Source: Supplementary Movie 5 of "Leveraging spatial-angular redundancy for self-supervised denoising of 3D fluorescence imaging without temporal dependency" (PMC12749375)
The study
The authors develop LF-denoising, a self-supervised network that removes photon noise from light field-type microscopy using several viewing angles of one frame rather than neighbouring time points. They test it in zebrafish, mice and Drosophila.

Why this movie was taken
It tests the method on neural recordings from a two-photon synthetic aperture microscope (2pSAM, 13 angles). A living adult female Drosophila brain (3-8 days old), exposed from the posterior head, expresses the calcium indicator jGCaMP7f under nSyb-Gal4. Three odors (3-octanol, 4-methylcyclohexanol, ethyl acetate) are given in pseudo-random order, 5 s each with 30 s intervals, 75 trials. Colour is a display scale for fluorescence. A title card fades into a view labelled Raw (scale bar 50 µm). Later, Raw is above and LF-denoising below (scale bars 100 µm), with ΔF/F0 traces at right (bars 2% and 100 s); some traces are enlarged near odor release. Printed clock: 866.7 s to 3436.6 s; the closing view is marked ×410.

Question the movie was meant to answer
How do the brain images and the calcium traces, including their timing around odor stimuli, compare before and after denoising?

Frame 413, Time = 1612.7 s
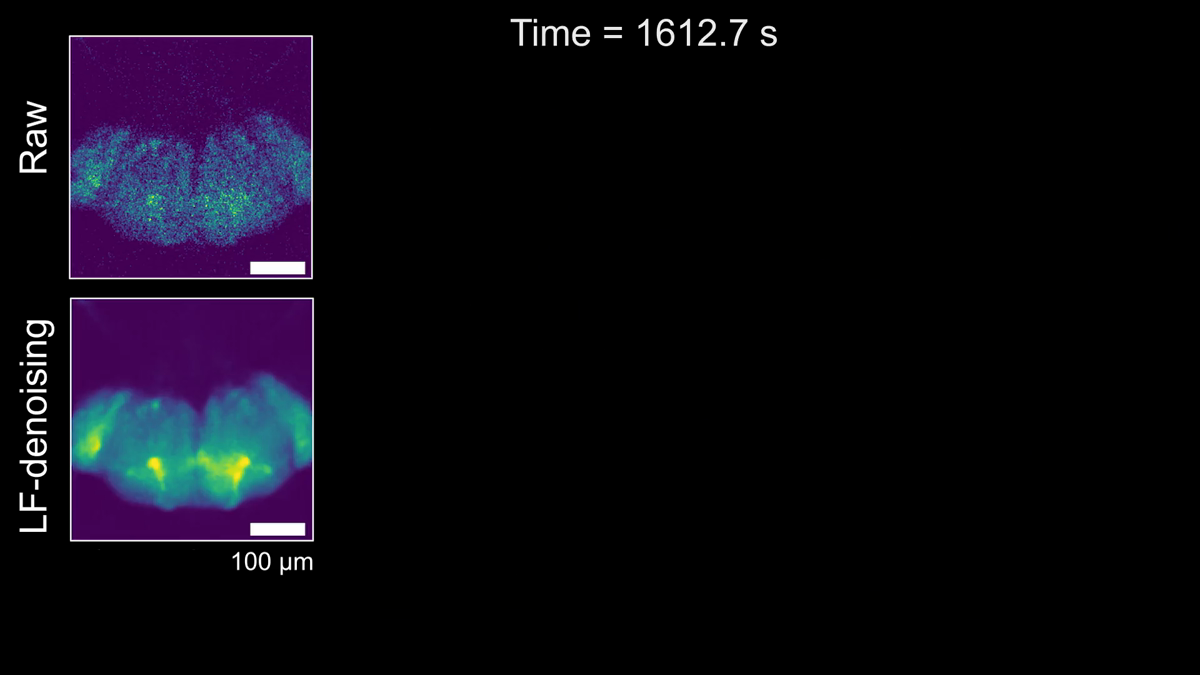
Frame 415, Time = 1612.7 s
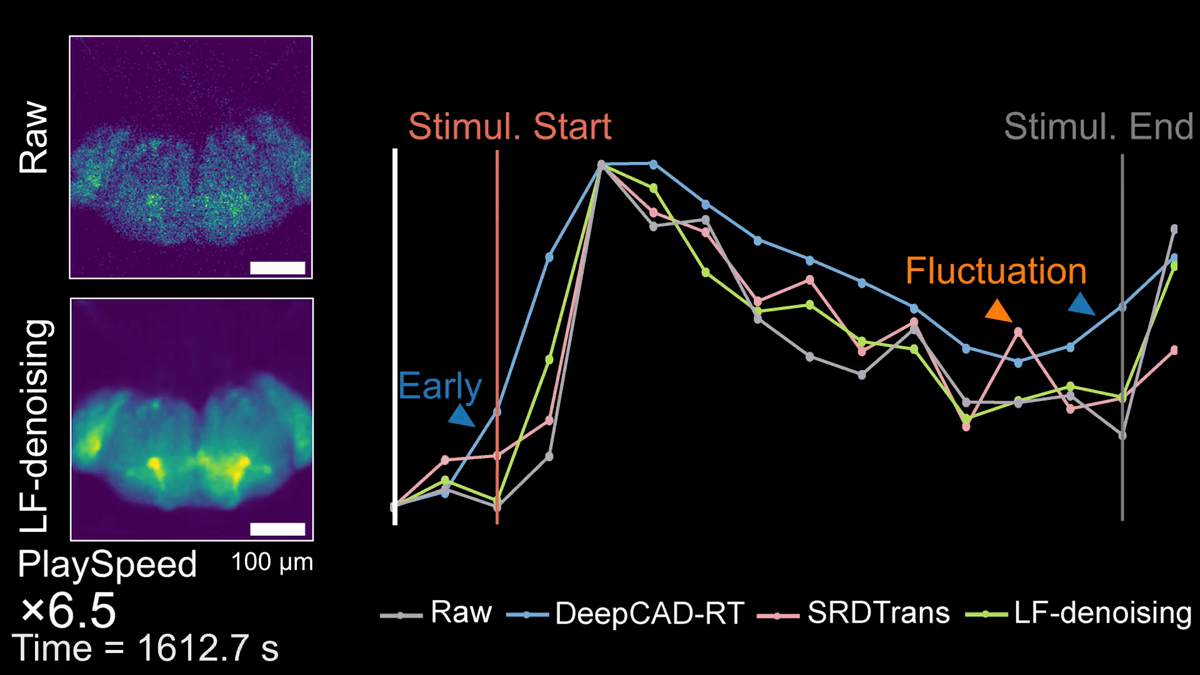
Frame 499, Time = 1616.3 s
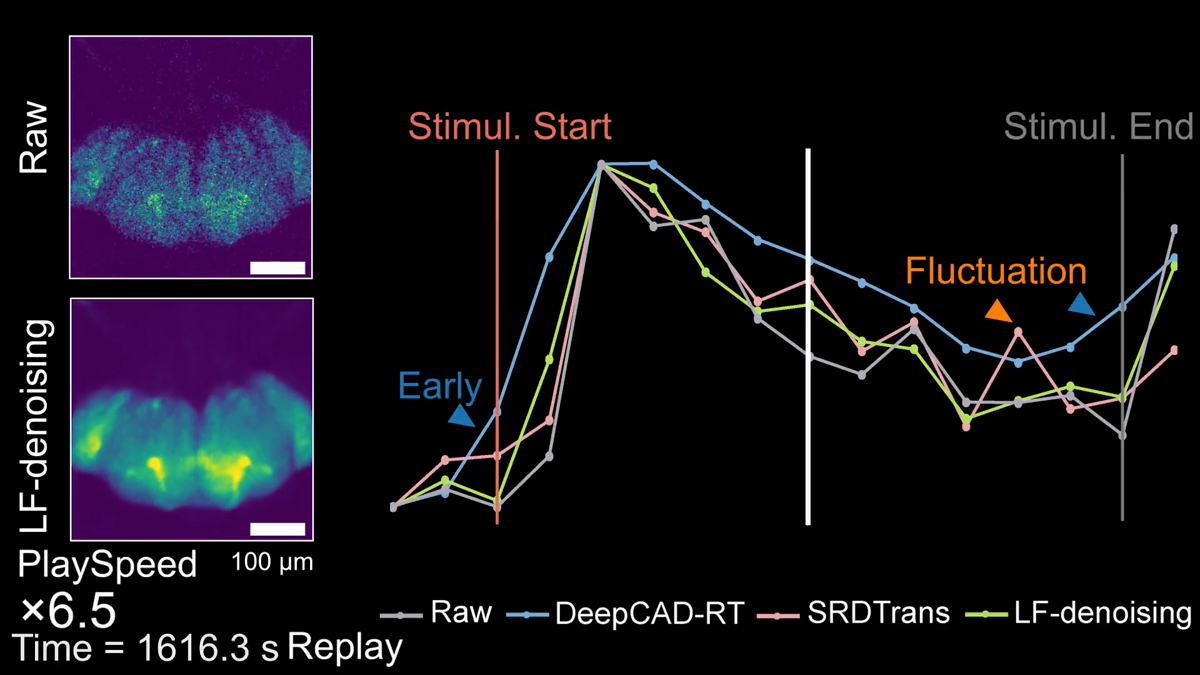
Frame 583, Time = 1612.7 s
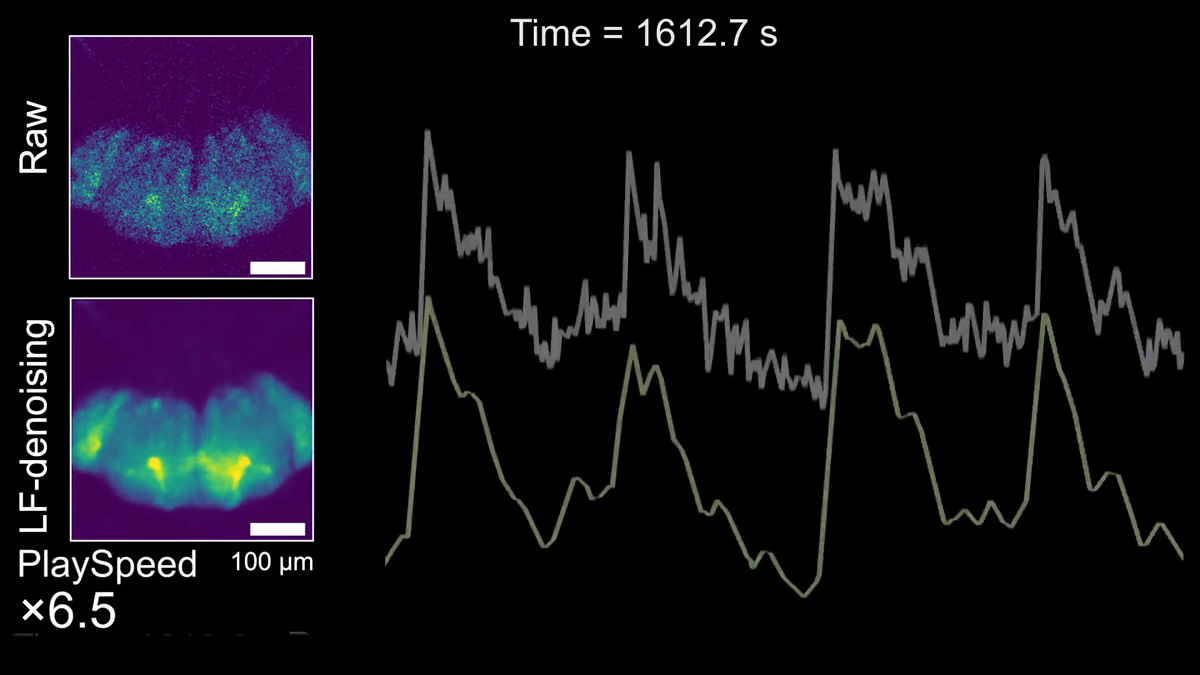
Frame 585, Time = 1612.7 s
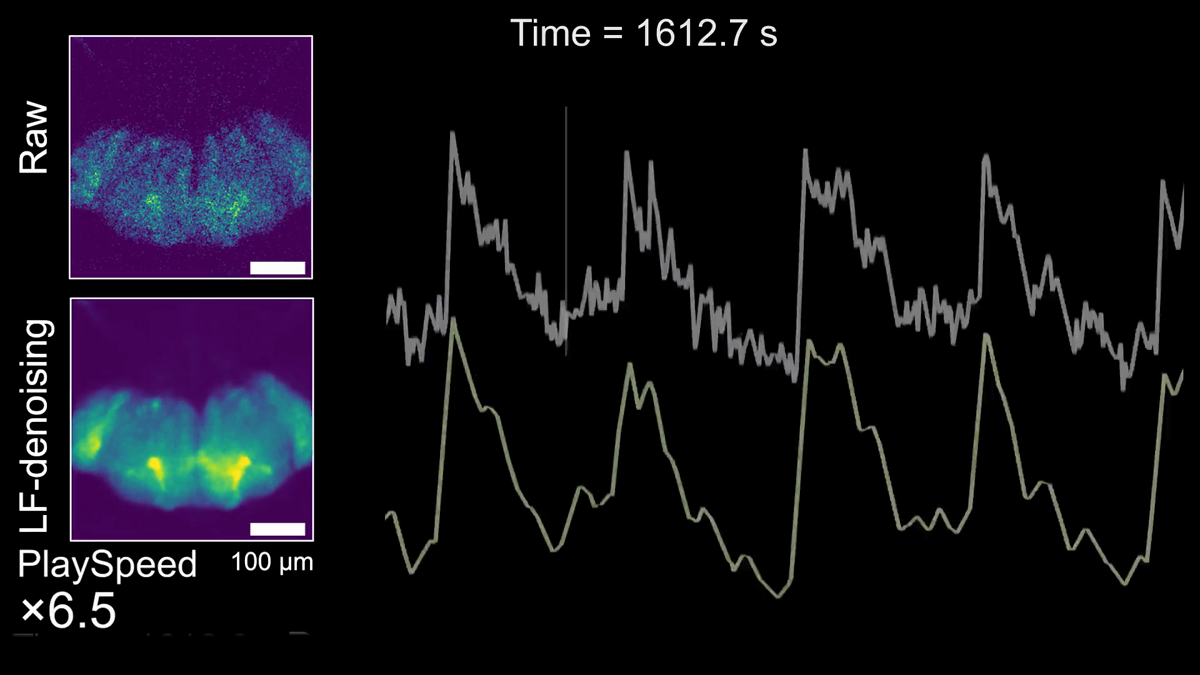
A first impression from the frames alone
LF-denoising shows much of the response one sample before raw, perhaps because the viewing angles are themselves spread over time. Seen: all traces share start and peak. At the first sample after odor start, raw has climbed to about 15% of its peak, SRDTrans to about 25% and LF-denoising to about 44%, although LF-denoising is flat at odor start itself. Samples are about 0.43 s apart. Established: a synthetic aperture two-photon microscope tilts one beam through its angles in turn, so the 13 views of one volume are not simultaneous. Inference: 13 views in about 0.43 s would be roughly 30 views per second. Borrowing between angles would then also mix time within one volume. An onset falling inside that volume would raise the pooled estimate if the raw trace is dominated by earlier or fewer views. This would cause sub-second blending without any use of neighbouring volumes, matching a lead confined to one sample. It matters for latency claims finer than one volume. One trial with noisy raw as reference cannot establish it.

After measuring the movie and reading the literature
Denoised fly-brain movie looks smoothed across several volumes
In one of two enlarged odor trials the denoised trace rises earlier than the raw one; in this movie the long denoised trace leads raw at 8 of 8 odor onsets, and the denoised images of one trial brighten before the odor mark, as if several neighbouring brain volumes had been averaged, although the step that does this is unknown.

The tests that would decide the proposed cause, single-angle traces at their true times, the 13-angle mean, and onset phase within the scan, need source data and could not be run.

The reader's measurement is right. In the enlarged odor trial, LF-denoising stands at 0.43 of its peak one sample after odor start, SRDTrans at 0.25 and raw at 0.15, while LF is flat (0.02) at the mark. The gap is about three times the scatter of the other gaps. But it is one point, scaled to a noisy raw peak, and it appears in 1 of 2 enlarged trials: the paper's second shows no lead.

The proposed cause, views of one volume taken in turn, rests on a sound premise: the companion fly study used 30 Hz acquisition with 13-angle scanning, and this dataset runs at 2.3 volumes per second. It cannot, however, exceed about 0.43 s, and this movie contains a larger effect.

First, the images beside the plot. In the one trial shown slowly, the raw panel falls until odor start, then jumps between +1 and +2 samples. The LF panel is already 18% up at odor start, 38% at +1, and peaks at +4 to +5. Three replays of the same data agree, background stays flat, and the panel resets within two frames at the replay cuts, which argues against compression.

Second, the long traces. LF leads raw at 8 of 8 onsets, by 0.9 to 4.0 samples, median about 2.9 (about 1.3 s). A box average of raw about eight samples long matches LF with correlation 0.99, against about 0.95 for unsmoothed raw. Line width accounts for only half a sample.

Some results go against a simple reading. The enlarged LF curve of the same trial is sharp, so the smoothing is not in every version of the LF signal. A box filter fits the LF images only roughly. The raw long trace is also drawn somewhat slower than my control. Panel alignment is uncertain by a few samples.

The best reading, an inference for this one recording, is that the displayed LF images and long LF trace were averaged across several neighbouring volumes. Which step did this is untested; the Methods describe single-volume input and no trace smoothing. The enlarged point may be a weaker form, noise, or, not excluded, angle mixing.

Fig. 6 plots the early point and wider LF peaks (1.21 v 0.73 s, P = 0.066) but labels only competing methods as early. Smoothing that makes onsets look early is a familiar artefact (opening only). This movie's LF images and long trace should not be used to judge timing finer than about 3 s.

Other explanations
(a) Mixing of sequential viewing angles inside one volume (first reader). For: 30 Hz and 13-angle scanning in the companion fly study, 2.3 volumes/s here; Fig. 6a draws angle 1 at the centre, so a centre-view raw trace would be early in the scan; a lead in 1 of 2 trials is also what onset phase would give. Against: it cannot exceed about 0.43 s, while the long-trace lead has a median near 1.3 s and the LF images rise before the mark. Not tested directly. About 15% for the enlarged point; below 3% for the multi-sample effect.
(b) Noise and peak normalisation. For: one point, noisy raw, 1 of 2 trials. Against: the gap is about 3 SD of the other gaps. About 40% for the enlarged point; not for the 8 of 8 onsets.
(c) Compression or frame blending of the LF panel. Against: the panel resets within two frames at both replay cuts, the raw panel jumps sharply in the same frames, replays agree. For: LF changes within a held sample, so some display interpolation is likely. About 10% as sole cause for the images; cannot explain the traces.
(d) Line simplification of the drawn long trace. For: LF is drawn with few, widely spaced vertices, and even the raw long trace rises somewhat more slowly than the rendering control (15% at -3.5 to -5.5 v -2.8 to -3.7 samples). Cannot affect the images. About 20% as a contributor.

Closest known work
Nearest opened: PMC12749375 (source paper): plots the lead and wider peaks without discussing the lead. PMC12485117 (opened at passages): same group's 2pSAM fly odor study; confirms 30 Hz, 13-angle scanning and per-angle denoising with DeepCAD-RT or SRDTrans; LF-denoising and within-volume time mixing do not appear in the passages read. PMC10766531 (SRDTrans, opened at passages): says temporal denoisers distort fluorescence kinetics when sampling is slow; same kind of problem, other methods. Not opened, search openings only: PMC3391960 (low-pass smoothing makes onset latency too short, in electrophysiology) and PMC6823504 (uses known scan times within slow frames). The 2pSAM method paper was not found. Left as new: only the measurement that this movie's LF display is smoothed across volumes; the mechanism class is known.

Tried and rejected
Cursor as a clock on the long traces (raw and LF cursors differ by about 4 px in frame 401, so panel alignment is uncertain by a few samples; kernel width is unaffected). The x83 and x410 sections (each kept frame skips many volumes). Movie 4 as a simultaneous-view control (too coarse). Exact filter from the LF images: not identified, box errors near 0.1. Compression as the cause: rejected by replay cuts. Line width as the cause: accounts for about half a sample only.

